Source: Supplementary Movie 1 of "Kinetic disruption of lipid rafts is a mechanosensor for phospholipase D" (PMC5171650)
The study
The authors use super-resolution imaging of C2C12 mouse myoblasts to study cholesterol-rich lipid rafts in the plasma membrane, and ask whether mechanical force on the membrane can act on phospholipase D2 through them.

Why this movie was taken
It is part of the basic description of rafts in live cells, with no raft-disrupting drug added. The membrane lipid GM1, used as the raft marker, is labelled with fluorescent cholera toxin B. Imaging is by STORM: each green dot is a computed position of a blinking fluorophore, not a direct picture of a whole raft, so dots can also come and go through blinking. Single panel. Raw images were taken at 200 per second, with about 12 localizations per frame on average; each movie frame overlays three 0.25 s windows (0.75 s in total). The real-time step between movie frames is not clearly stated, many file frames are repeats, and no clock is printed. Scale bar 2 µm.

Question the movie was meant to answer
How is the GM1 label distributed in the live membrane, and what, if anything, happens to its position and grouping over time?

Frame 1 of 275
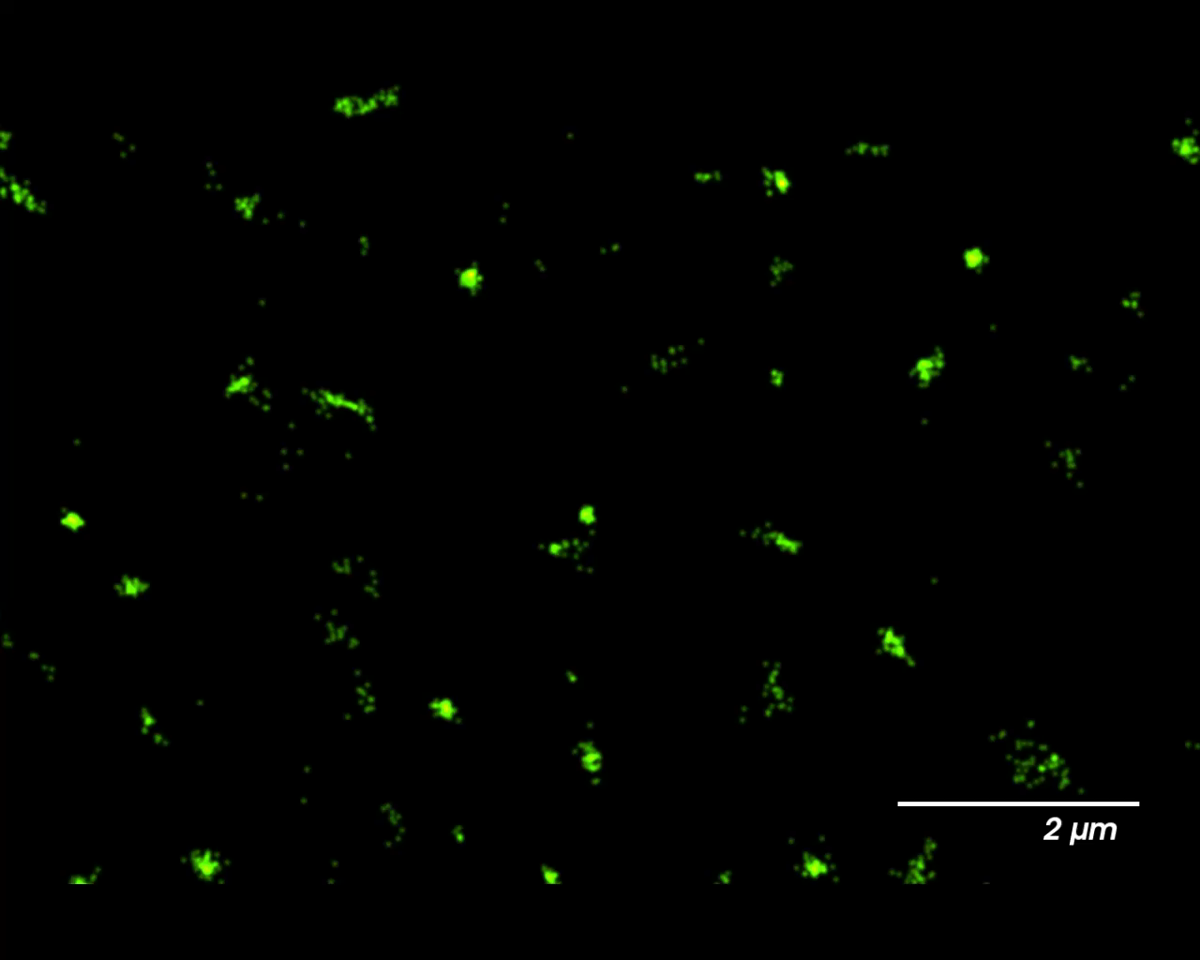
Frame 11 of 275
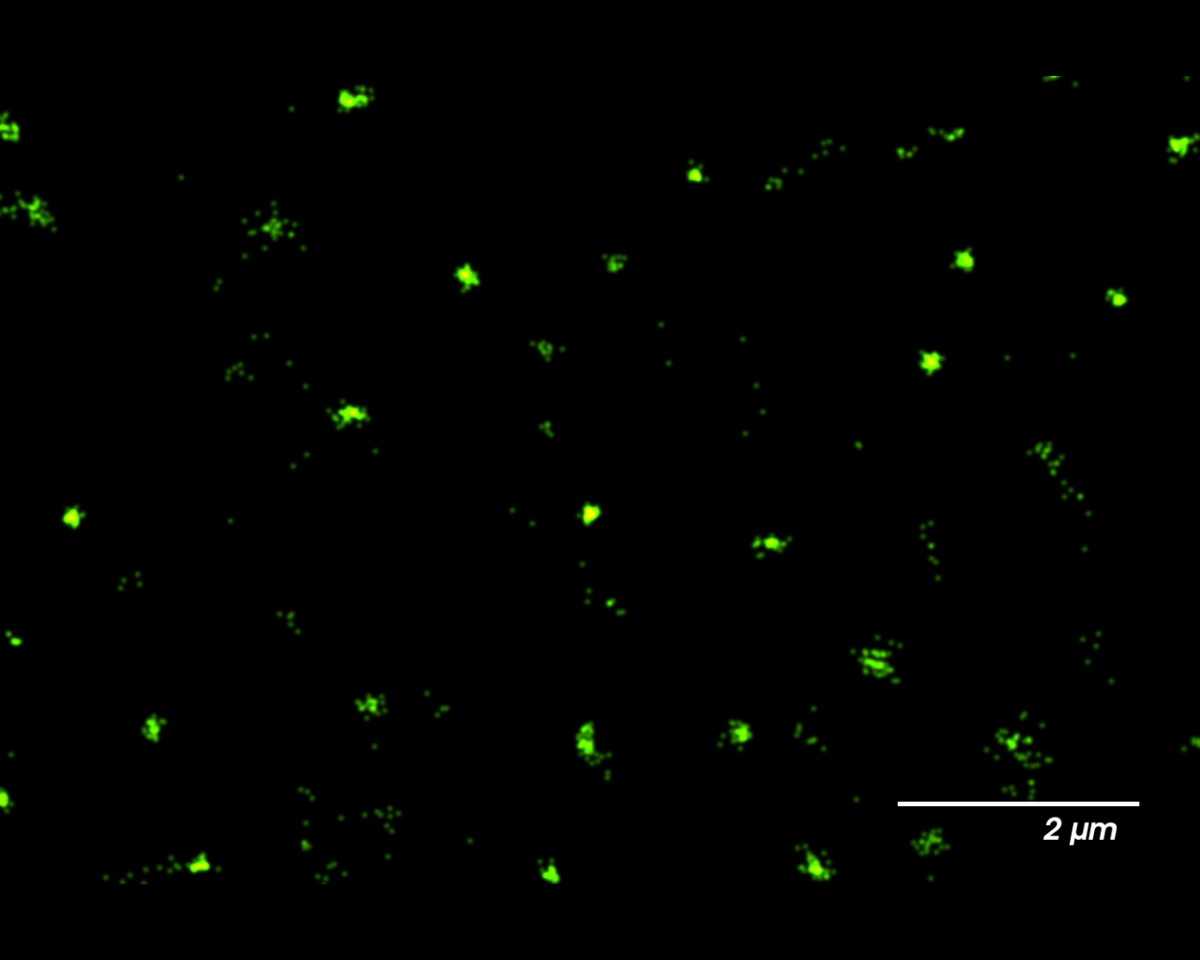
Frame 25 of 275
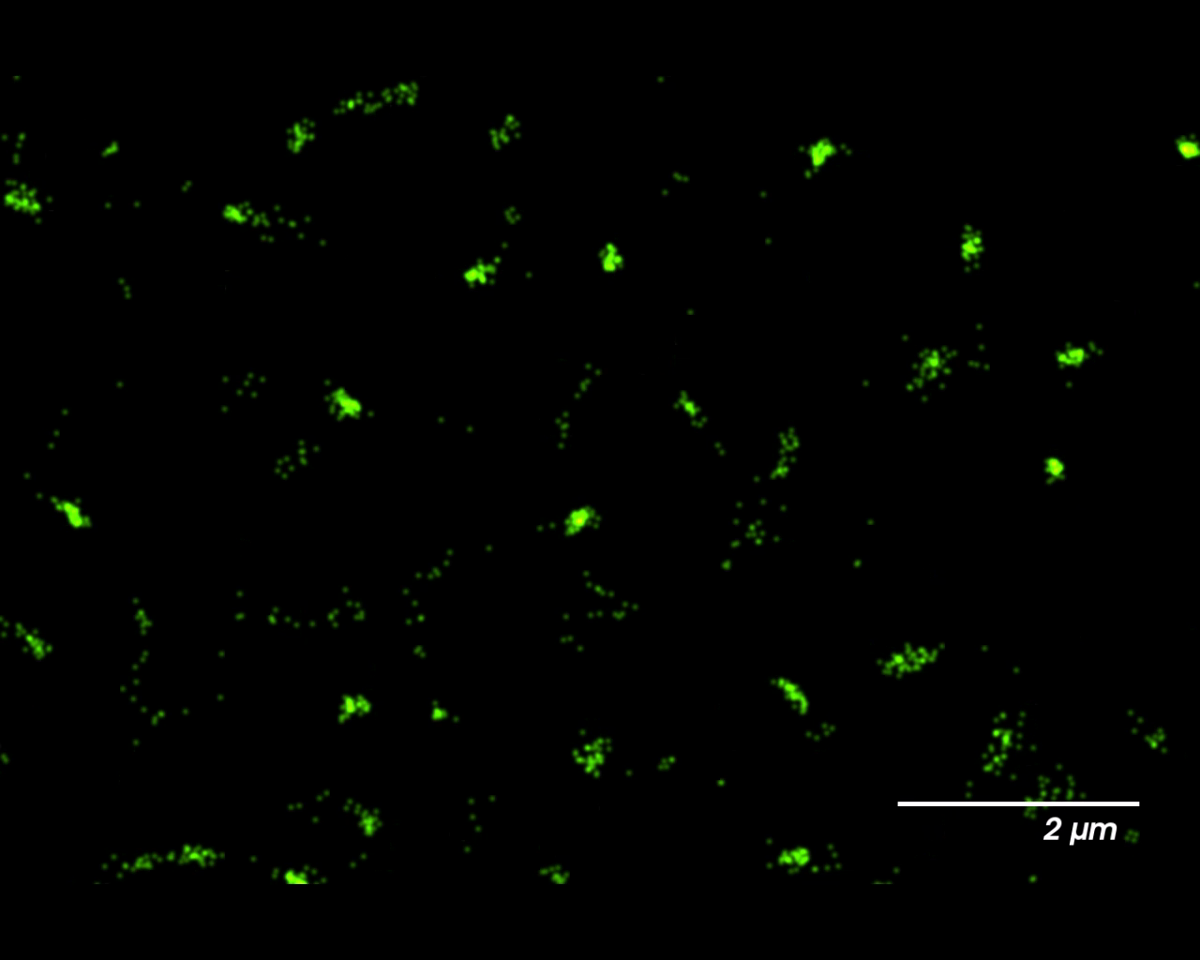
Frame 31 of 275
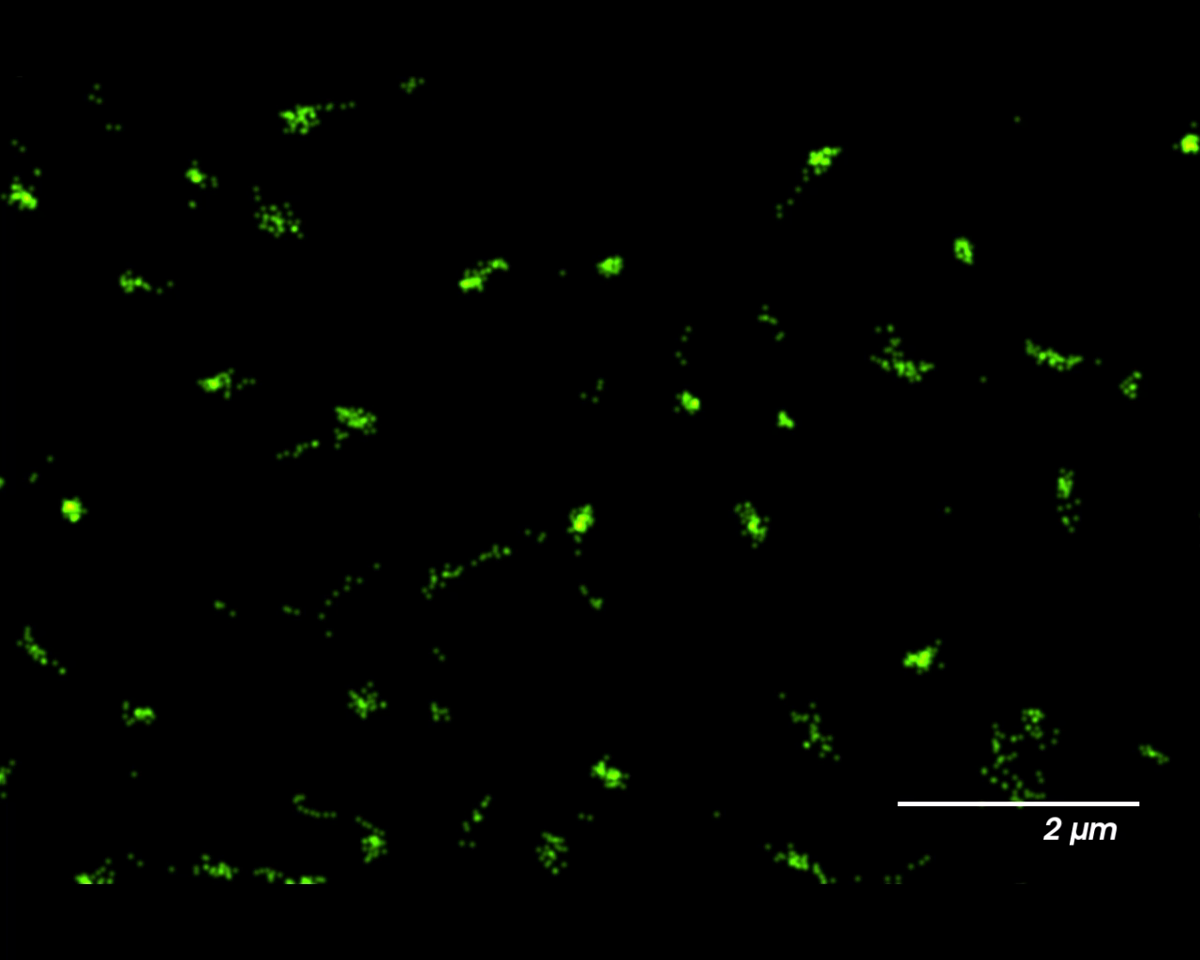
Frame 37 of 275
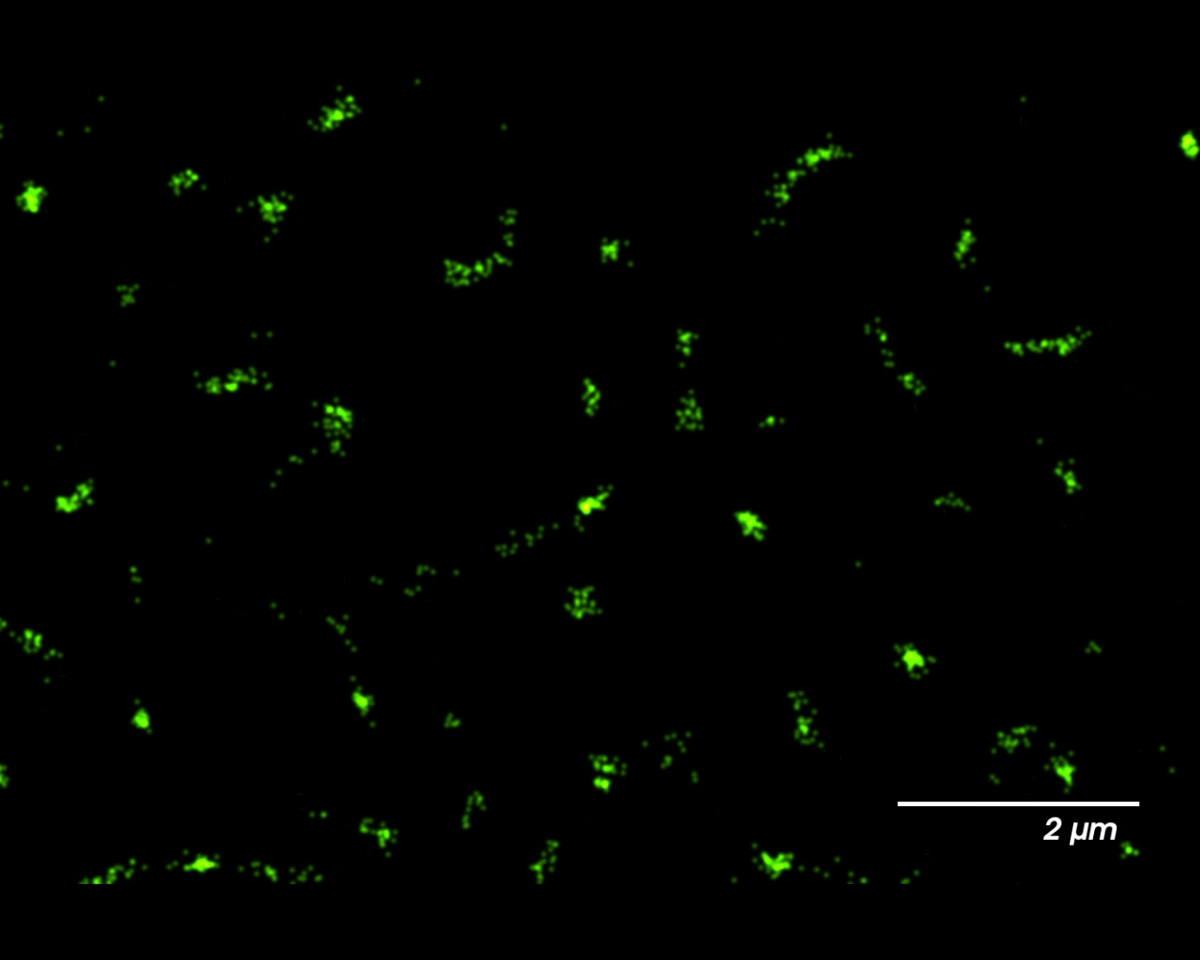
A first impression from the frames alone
The longest-lived GM1 sites are two that the notes do not single out. Seen: the lower-right site holds a group in nearly every sampled image from frame 1 to about 180. It is sparse or empty around 188-211, then occupied again from 219 to 274, mostly within a few tenths of a micrometre. The site at the upper-right edge is occupied in almost every sampled image to about frame 125, then recurs to frame 274. Bottom-left (1-16, 48, 79, 103, 157-172, 266-268) and bottom-right positions also come back repeatedly. Inference: long-term re-occupancy may be concentrated in a few anchored sites, with most of the membrane showing little memory, so a single field-average persistence would hide two populations. Clathrin or caveolar pits, adhesions, or toxin stuck to the glass are candidates. Stuck toxin should not stretch into streaks, but the lower-right site does.

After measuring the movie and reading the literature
Two recurring GM1 sites are published hubs
Two spots where a labelled membrane lipid keeps reappearing in one cell are real, but only one stands out, many other spots in the field also recur, and the paper's own figure already draws both as 'hubs'.

What the movie cannot test comes first: with one colour, one untreated cell and no bare glass, nothing here identifies what holds GM1 at a site. One test also leans against my reading: site densities fit two components somewhat better than any single family tried, although 8% of simulated single-gamma fields do the same.

The GM1 label keeps coming back to the same places, and this is real. In 99 distinct images, 29 sites reach an occupancy of 0.3, against about 0.5 site by chance, and the best reaches 0.88 against 0.29. Drift is about 17 nm.

Of the two sites named as longest-lived, one holds up. The lower-right patch has label in 99 of 99 images when a 450 nm circle is counted. Its supposed gap is sparse rather than empty. Its lead depends on its width: first of 64 with wide circles, 14th with a 100 nm circle. The upper-right edge site recurs but ranks between 5th and 30th, partly because the frame crops it. Two unnamed sites beat it at all 21 settings tried.

The idea that a few anchored sites carry the memory fails its direct test. Early and late maps correlate at 0.71, at 0.66 without the named two, and still at 0.55 without the top twenty. Outside the ten densest sites, early and late ranks still agree at 0.60. Strong sites are, however, steadier than a simple count model predicts, so graded classes remain possible.

The patch is broader than ten other sites measured, and its groups shift by about 167 nm between images, levelling off near 230 nm. That is movement within a bounded zone and argues against toxin stuck to glass. Actin confines this probe in another cell type. The paper's own latrunculin control left PLD2-raft proximity unchanged, but did not test where rafts sit. Membrane relief could also produce such a patch. The cause is untested.

In the one other movie, with cyclodextrin, recurrence is weaker after matching counts: 0.57 against 0.81 for the best site. One cell each does not establish a drug effect.

The paper already has the finding. It describes 'hubs', and Fig. 1d is this movie's time average. Registration with eight other hubs lands both sites on drawn hubs, the lower-right one visibly the largest. Figs 2, 3 and 5 add nothing on persistence. Recurrent hotspots are known for other molecules. Only the occupancy numbers are extra.

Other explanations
1. A few anchored sites in an otherwise memoryless membrane: about 5%. Against: memory survives masking the top 20 sites (0.55). A milder form, two classes of site density with both keeping memory: about 20%. For: BIC preference and steadier strong sites. Against: 8% of single-gamma simulations match it; one cell.
2. Membrane relief (fold, ruffle, out-of-plane patch) concentrating label at the lower-right site: about 30%, compatible with the hub reading. For: broad, sparse patch, and relief is known to mimic clusters. Nothing in the movie tests it.
3. Toxin stuck to glass: about 5% for the lower-right patch, up to 15% for some compact sites. Against: lower-right groups move about 167 nm between images and spread 200 nm within one, well above the paper's 26 nm precision for fixed cells; live precision is not given. Compact sites also shift about 90-140 nm. No bare-glass control.
4. Blinking or overlapping display windows: explains only short memory; repeats within 1 px fall from 7% at lag 1 to 1% at lag 2.
5. Chance with clumped images: rejected by relocation.
6. Drift or splices: 2 px drift. Counts step up at frame 24 (268 to 402), then decline, which lowers late occupancy everywhere.

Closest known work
Nearest: PMC5171650 (source; opened). Same movie, both sites drawn as hubs. Left as new: only the per-site occupancy numbers and the masking test.
PMC3325267 (opened, passages): CTxB diffusion in live COS-7 cells is confined by actin- and ATP-dependent processes and unaffected by caveolae; same probe, but FRAP averages, no individual sites.
PMC10250379 (opened, passages): recurrent clustering 'hotspots' of syntaxin1a in live single-molecule data with a formal test; same kind of phenomenon, different molecule.
PMC11217499 (opened, passages): membrane relief mimics clusters in live localization microscopy, including CD59; an uncontrolled rival here.
PMC5500227 (abstract opening only): actin meshwork confines membrane proteins transiently; possible mechanism.
PMC7563750 (abstract opening only): induced GM1 clusters by single-molecule imaging; fixed recurring sites not mentioned in the part read.

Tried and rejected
Relocating images in blocks of 1, 3 and 8 (chance rejected). Masking named and top sites (memory remains). Single families against mixtures (went mildly against a single distribution; not decisive). Common-dispersion count model (keeps rank order, under-predicts strong sites). Radius and threshold sweep (lower-right rank 1 to 18, edge site 5 to 30). Count-matched comparison with the cyclodextrin movie. Drift by cross-correlation. Limits: peak detection undercounts tight bright groups; the scale bar hides part of the lower-right patch; the edge site is cropped; one cell per condition; time step uncertain.

